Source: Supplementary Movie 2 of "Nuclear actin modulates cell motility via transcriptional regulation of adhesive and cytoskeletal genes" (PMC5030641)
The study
The authors ask what actin inside the nucleus does in human keratinocytes. They made HaCaT lines that stably express GFP-tagged β-actin, either wild type or carrying a nuclear localization sequence (NLS-actin), which forces actin to accumulate in the nucleus, and compared them with the parental HaCaT line.

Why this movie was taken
It is a scratch assay on the NLS-actin line; Supplementary Movie 1 is the matching film of the parental line. A confluent cell layer was scratched with a 200 µl pipette tip, leaving a cell-free gap between two cell sheets, and one field was filmed. It is a single greyscale panel that looks like phase contrast; no fluorescence is shown, so the GFP-actin itself is not visible. The movie legend gives 10 min per frame over 12 h (72 frames); the methods describe time-lapse every 30 min for 24 h, so the legend is followed here. No clock or scale bar is printed, and the time between scratching and the first frame is not given.

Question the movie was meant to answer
How do NLS-actin cells, both at the wound edges and further back in the sheets, behave after the scratch, and what happens to the gap over the filmed period?

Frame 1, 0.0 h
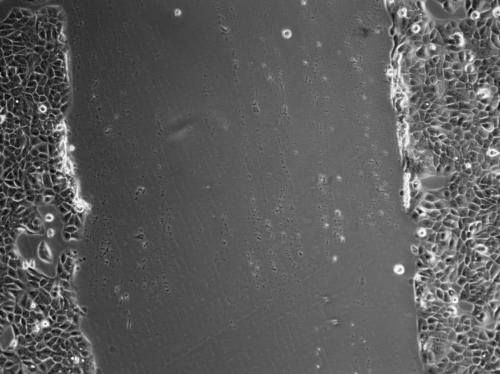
HaCaT keratinocytes form an epithelial sheet, its cells joined by cadherin junctions and desmosomes and anchored to the dish through integrins. In keratinocyte sheets generally, a scratch removes neighbours and releases contact restraint; damage signals and EGFR activity then help edge cells polymerize actin through Arp2/3 into lamellipodia, while junctions pass the pull to followers behind. These cells carry NLS-actin, so the film asks whether excess nuclear actin, which in other systems alters transcription through MRTF/SRF and RNA polymerases, changes that response. The GFP-actin is not visible here, so only its consequences for shape and movement can be read.

The system is wounded but has not visibly begun to close. Two sheets of tightly packed, polygonal cells face a gap spanning about two-thirds of the field, empty except for remnants and a few rounded, probably dislodged cells. Stretches of both margins are heaped and phase-bright, probably cells torn or folded back by the tip, and no broad lamellipodia are evident. The sheets are not perfectly confluent: small holes lie behind the edges. A larger one in the left sheet opens into the wound through a channel about one cell wide and holds a spindle-shaped cell and two rounded ones, so some interior cells also have free borders. Rounded bright cells on the sheets could be mitotic, dying or loosely attached; one frame cannot distinguish these.

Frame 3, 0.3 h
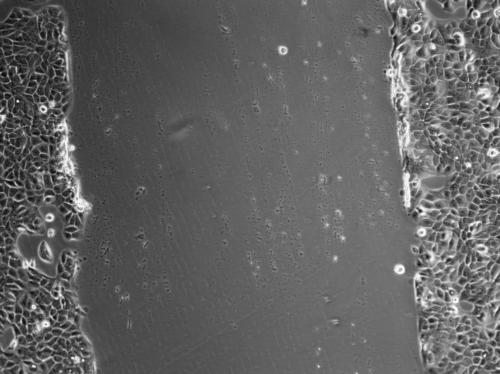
The sheets have not visibly begun to advance. Both margins keep their outlines, the heaped stretches remain in place, and the holes behind the edges stay open, with the spindle-shaped and rounded cells still inside the left one. In epithelial sheets generally, edge cells need tens of minutes to hours after wounding to rebuild actin at the free border, form new integrin adhesions and pull on their followers. Twenty minutes without measurable advance therefore says nothing yet about whether NLS-actin slows that response.

What moved were rounded cells in the gap. One travelled several cell diameters in each ten-minute step, toward the left sheet; a new bright body at that sheet's upper part lies on its path and is probably the same cell. Keratinocytes do not crawl that fast, and this one was not spread, so it was almost certainly loose and carried by medium flow. A second shifted only one to two diameters, while a third near the right margin stayed put, perhaps weakly attached. These are dislodged cells, not migrants closing the wound.

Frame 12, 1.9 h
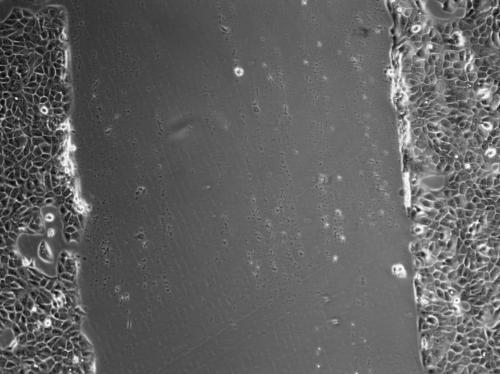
Almost two hours into filming, the NLS-actin sheets as a whole have not advanced, but their cells divide and begin to fill small concave spaces. Most of both margins stays in place; only the indented stretch below the right heap gains about half a cell width. In the right sheet, two small holes shrink, the one beside the heap by about a third and one lower down more clearly. In other epithelia, crawling or a contractile actomyosin cable can close such gaps, and the cable works best where the border is concave (PMC4510701). In the matching parental film, cells behind the edges have by now moved up to about a third of a cell width toward the wound. Here they have barely shifted. The free borders of the left hole are not heaped yet also stall, so tip damage alone is an unlikely explanation.

Two cells probably complete mitosis: one in the upper right sheet becomes a pair at about 0.7 h and loses its bright outline by 1.5 h, and one in the lower left sheet rounds up by about 0.9 h and is a bright pair by 1.7 h. The rounded cell beside the right margin becomes lobed from about 1.2 h, either dividing, blebbing or starting to spread. The loose cell drifts unspread, mostly in one late shift, which suggests passive transport.

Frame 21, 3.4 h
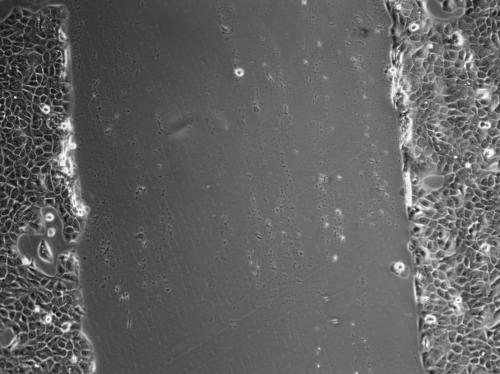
The two sheets remain stalled well into the fourth hour, yet division and local spreading continue in NLS-actin cells. Two cells in the right sheet divide almost in step: each rounds up at about 2 h and becomes a pair at about 2.7-2.9 h, one low near the margin, the other farther back. In the lower left sheet, the earlier pair flattens into its neighbours by about 2.4 h, as expected of daughters re-adhering, and another cell there has rounded by 3.4 h. The stall is therefore not a general shutdown of the cortex or cell cycle.

The rounded cell beside the right margin puts out a thin, flat zone on two sides of its bright body, clear by about 2.4 h. This favours attachment and spreading and suggests that the exposed surface can support adhesion. A rounded cell in the indented stretch below the right heap also flattens into the border, whose outline straightens. Below the left heap, the margin gains only a sliver of lamella. Both small holes in the right sheet narrow further, the one beside the heap now to about half its starting area. Small concave openings thus shrink while long borders do not move, as if border tension works but crawling is weak or restrained; that is a guess. The loose cell stays where it was.

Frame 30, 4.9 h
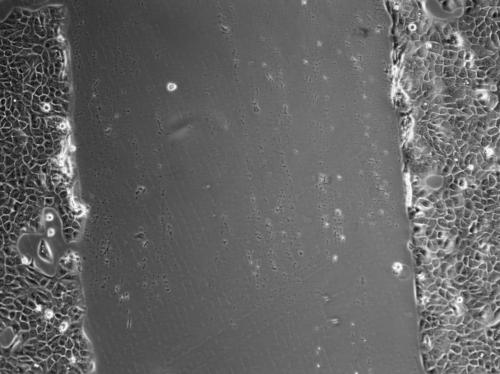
Nearly five hours in, the NLS-actin sheets have not advanced, though their smallest gap has closed. The small hole low in the right sheet is no longer evident after about 4 h, and the one beside the right heap narrows a little more. Both wound margins hold, apart from a few micrometre-scale slivers of lamella. In the matching parental film, cells behind the edges have by now moved half to almost one cell width toward the wound, so the usual delay in edge activation explains this stall less well. Restraint by neighbours or weak protrusion remain possible.

Division runs normally to its end. The two pairs in the right sheet lose their bright outlines between about 3.7 and 4.3 h, as daughters flatten. In the lower left sheet, the cell that had rounded by 3.4 h stays round for about an hour and becomes a bright pair at about 4.4-4.7 h, so it was probably mitotic.

The attached cell beside the right margin withdraws its spread zone on the wound side and keeps a thin disc on the side facing the sheet, without travelling. It can adhere and change shape, but does not crawl into the open space. The loose cell drifts about seven diameters leftward, unspread and at uneven speed, still consistent with flow.

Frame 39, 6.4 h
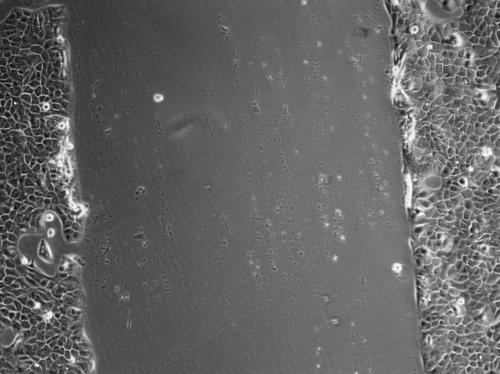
The NLS-actin sheets are still stalled at 6.4 h, and one free border now moves the wrong way. The lower lip of the left hole's channel, a convex tongue of cells, withdraws by about a third to half a cell width, so the channel widens instead of closing. In other epithelia, a contractile cable at the edge can pull convex stretches backward while it draws concave ones forward, and crawling must overcome it (PMC4510701). Border tension without enough crawling would fit, but that is a guess. The heaps on both sides also shift and fold; ahead of the left heap a thin, flat band under a cell wide becomes visible, while the outer border gains no ground. Below the right heap the earlier indentation stays filled and the margin looks straighter, with no leader cell.

The attached cell beside the right margin keeps its thin disc on the sheet side. The disc is fainter but does not move, so its adhesion is stable and its protrusion is not renewed. The hole beside the right heap no longer shrinks clearly.

In the lower left sheet, the bright pair flattens by about 5.2-5.6 h, as daughters re-adhere, while older bright bodies next to it persist. The loose cell drifts only about two diameters, slower than before.

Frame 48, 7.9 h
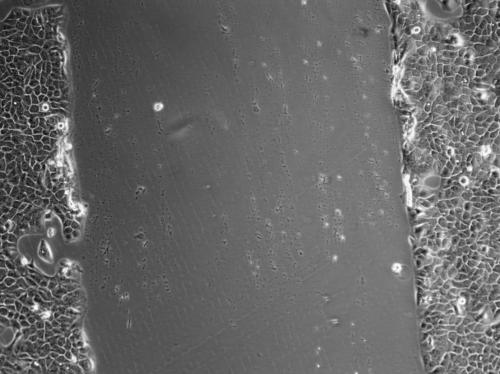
Nearly eight hours in, the NLS-actin sheets still do not migrate into the wound, and part of their free border keeps retreating. The lower lip of the left hole's channel has now withdrawn by most of a cell width from its starting position, so the channel is clearly wider, while neither wound margin gains measurable ground. In the matching parental film, both sheets have moved toward the wound by this time, the left by more than a cell width.

At the upper end of the left hole, the rounded cell loses its bright rim between about 7.1 and 7.4 h and flattens against the adjoining sheet, probably re-adhering, though whether it had just divided is unclear. It fills a little of that lobe, and the spindle-shaped and rounded cells inside do not travel. Spreading of one cell is thus possible without collective advance.

Newly rounded cells appear in both sheets by about 7.8 h, possibly entering mitosis. The attached cell beside the right margin keeps the same faint, thin disc on its sheet side, so it has settled into a fixed shape instead of probing its surroundings. The loose cell shifts about one diameter, then stops by 7.1 h, still unspread; the flow may have weakened, or it may have attached loosely.

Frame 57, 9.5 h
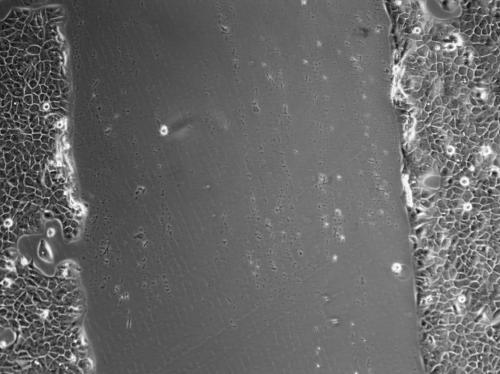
The NLS-actin sheets are still held in place at 9.5 h: cells round up and flatten within them, but neither margin gains measurable ground, and the cells in the left hole do not travel. At the lower lip of that hole's channel, the wound-facing corner pulls back a further half cell width or so by about 8.7-9.0 h, then stops. A ring-shaped, rounded profile in this lip fades between about 8.5 and 8.8 h, perhaps a cell flattening there, yet the border gains nothing and the channel stays wide. Such shape change without net gain suggests that these border cells contract and respread but do not hold new ground.

More cells round up behind the edges, including one left of the hole, clear by 8.8 h, others low in the left sheet by 9.5 h, and one in the right sheet below two that were already round. Some may be entering mitosis. The two older ones have stayed round for almost two hours without becoming a pair. Dividing cells earlier in this film went from rounding to flattening in about 1.5-2 h, so these are late but not yet clearly abnormal.

The loose cell moves again, about two diameters along the gap, mostly between 8.1 and 9.0 h, so its pause was probably weaker flow rather than firm attachment.

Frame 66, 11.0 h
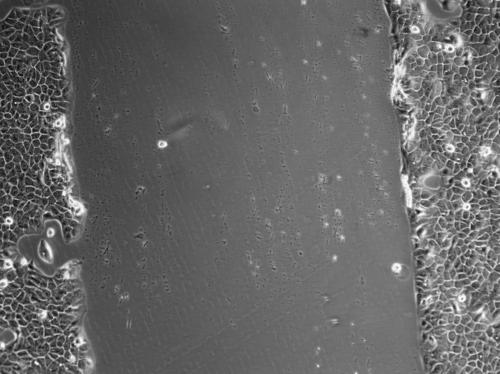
The NLS-actin sheets are still not closing the wound at 11 h: neither margin gains measurable ground, no leader cell emerges, and the hole beside the right heap stays open without shrinking. With so long a stall, activation delay alone seems unlikely. Weak protrusion, poor adhesion turnover or strong cohesion could each contribute, but phase contrast cannot link them to nuclear actin.

The cells at the lower lip of the left hole's channel shift their weight toward the wound. Their dome becomes a slope, mostly between about 10.1 and 10.5 h: the hole-facing shoulder sinks a little further, while the wound-facing corner pushes back out by about half a cell, recovering ground it had lost. The exchange leaves the channel about as wide as before. These border cells are thus mechanically active, pulling in one place and extending in another, without building a lasting advance.

The two long-rounded cells in the right sheet remain bright after more than 3 h, well beyond the 1.5-2 h that dividing cells took earlier, making prolonged arrest, death or loose attachment likelier than routine mitosis. The one below them has been round for over 2 h. The loose cell, still unspread, shifts under two diameters along the gap after 10.1 h.

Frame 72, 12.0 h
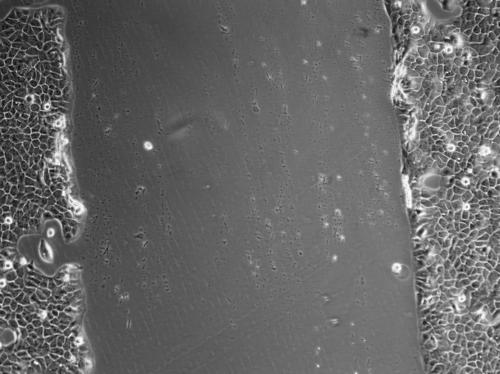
The NLS-actin sheets end the 12 h film without closing the wound: neither margin gains measurable ground in this last hour, and the gap is as wide as at the start to within a few per cent. In the matching parental film the gap narrows by roughly an eighth, with the left sheet moving about two cell widths. Parental cells do not close the wound either, but they do advance, so the stall seems to belong to the NLS-actin line, as far as one field of each can show. In smooth muscle cells, a nuclear-targeted, polymerization-defective actin inhibits SRF and TEAD and slows scratch closure, though it did not slow coronary endothelial cells (PMC7262588). A similar effect on genes for protrusion or adhesion could act here, but that is a guess.

The cells remain active. In the upper left sheet, a cell that had begun to round turns phase-bright by about 11.8 h, possibly entering mitosis. The left hole stays open around its spindle-shaped and rounded cells, and the lower lip of its channel draws back slightly again. The attached cell by the right margin keeps its thin disc without moving, and the two long-rounded cells in the right sheet remain bright after more than 4 h. The loose cell drifts another diameter or two leftward, still unspread.

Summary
HaCaT keratinocytes form a cohesive epithelium. In such sheets, a wound normally prompts edge cells to build actin-driven lamellipodia and integrin adhesions, while junctions transmit their pull to followers. Here the NLS-actin sheets faced an open gap at 0.0 h and had not advanced measurably at 12.0 h. Local changes cancelled out: an indented stretch below the right heap filled by about half a cell width in the first 2-3 h, thin flat bands under a cell wide appeared along parts of the margins, and the lower lip of the left hole's channel withdrew by about one cell width between about 5 and 12 h. No leader-cell front formed. Cells nonetheless divided: at least five rounded, paired and flattened in the first 5.6 h, taking about 1.5-2 h where the whole sequence was seen. A cell flattened into the left hole's border at 7.1-7.4 h, but the hole stayed open. A cell attached beside the right margin spread on two sides by 2.4 h, lost the wound-side part by 4.9 h and kept a thin disc on the sheet side to the end, without travelling. The loose cell crossing the gap stayed unspread and was probably carried by flow. The system therefore retained division, shape change and adhesion without converting them into collective migration. Excess nuclear actin might alter genes supporting migration, but this film cannot show it.

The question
The NLS-actin cells did not close the gap, whose width stayed the same to within a few per cent over 12 h. Edge cells made only narrow lamellae and drew out no followers. Cells farther back rounded, divided and jostled, but showed almost no collective flow: by 10 h their average shift toward the wound was about a tenth of a cell width or less, against one to two cell widths in the parental film. The parental gap also remained open, but narrowed by roughly an eighth. So the movies together answer the question for one field each: parental sheets advance collectively and NLS-actin sheets do not. They do not show that nuclear actin is the cause. That requires replicates and ideally a line expressing wild-type GFP-actin, since heaped edges or clonal differences could also slow closure. In smooth muscle cells, a nuclear-targeted, polymerization-defective actin slows scratch closure and lowers SRF and TEAD activity (PMC7262588), which makes a transcriptional route plausible.

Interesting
First, a small opening in the lower right sheet, visible at 0.0 h, is no longer evident after about 4 h, and one beside the right heap shrinks by more than half by about 5 h, then stops, while the left hole persists. Closure may work over short distances, by crawling or an actomyosin purse-string. The shrinkage is clear, the mechanism is not. Standardized gaps of several sizes, with live actin and myosin imaging, would test this.

Second, concave borders filled or smoothed while the convex lip of the left hole's channel pulled back, by about one cell width, and partly pushed out again on its wound side. In other epithelia, a contractile edge cable pulls convex stretches backward and concave ones forward, with crawling opposing it at convex sites (PMC4510701). NLS-actin cells may therefore keep edge contraction but lack crawling. The movements are clear, the mechanism a guess. Laser cutting of the border and phospho-myosin staining, compared with the parental line, would test it.

Third, a rounded cell in the upper left sheet occupies nearly the same place from 0.0 to 12.0 h, and two in the right sheet stay rounded for over 4 h, while dividing cells took about 1.5-2 h. Arrest, death or loose attachment are likelier than routine mitosis. Persistence is fairly certain, cause is not. Histone imaging, caspase and viability markers, compared with the parental line, would distinguish these.

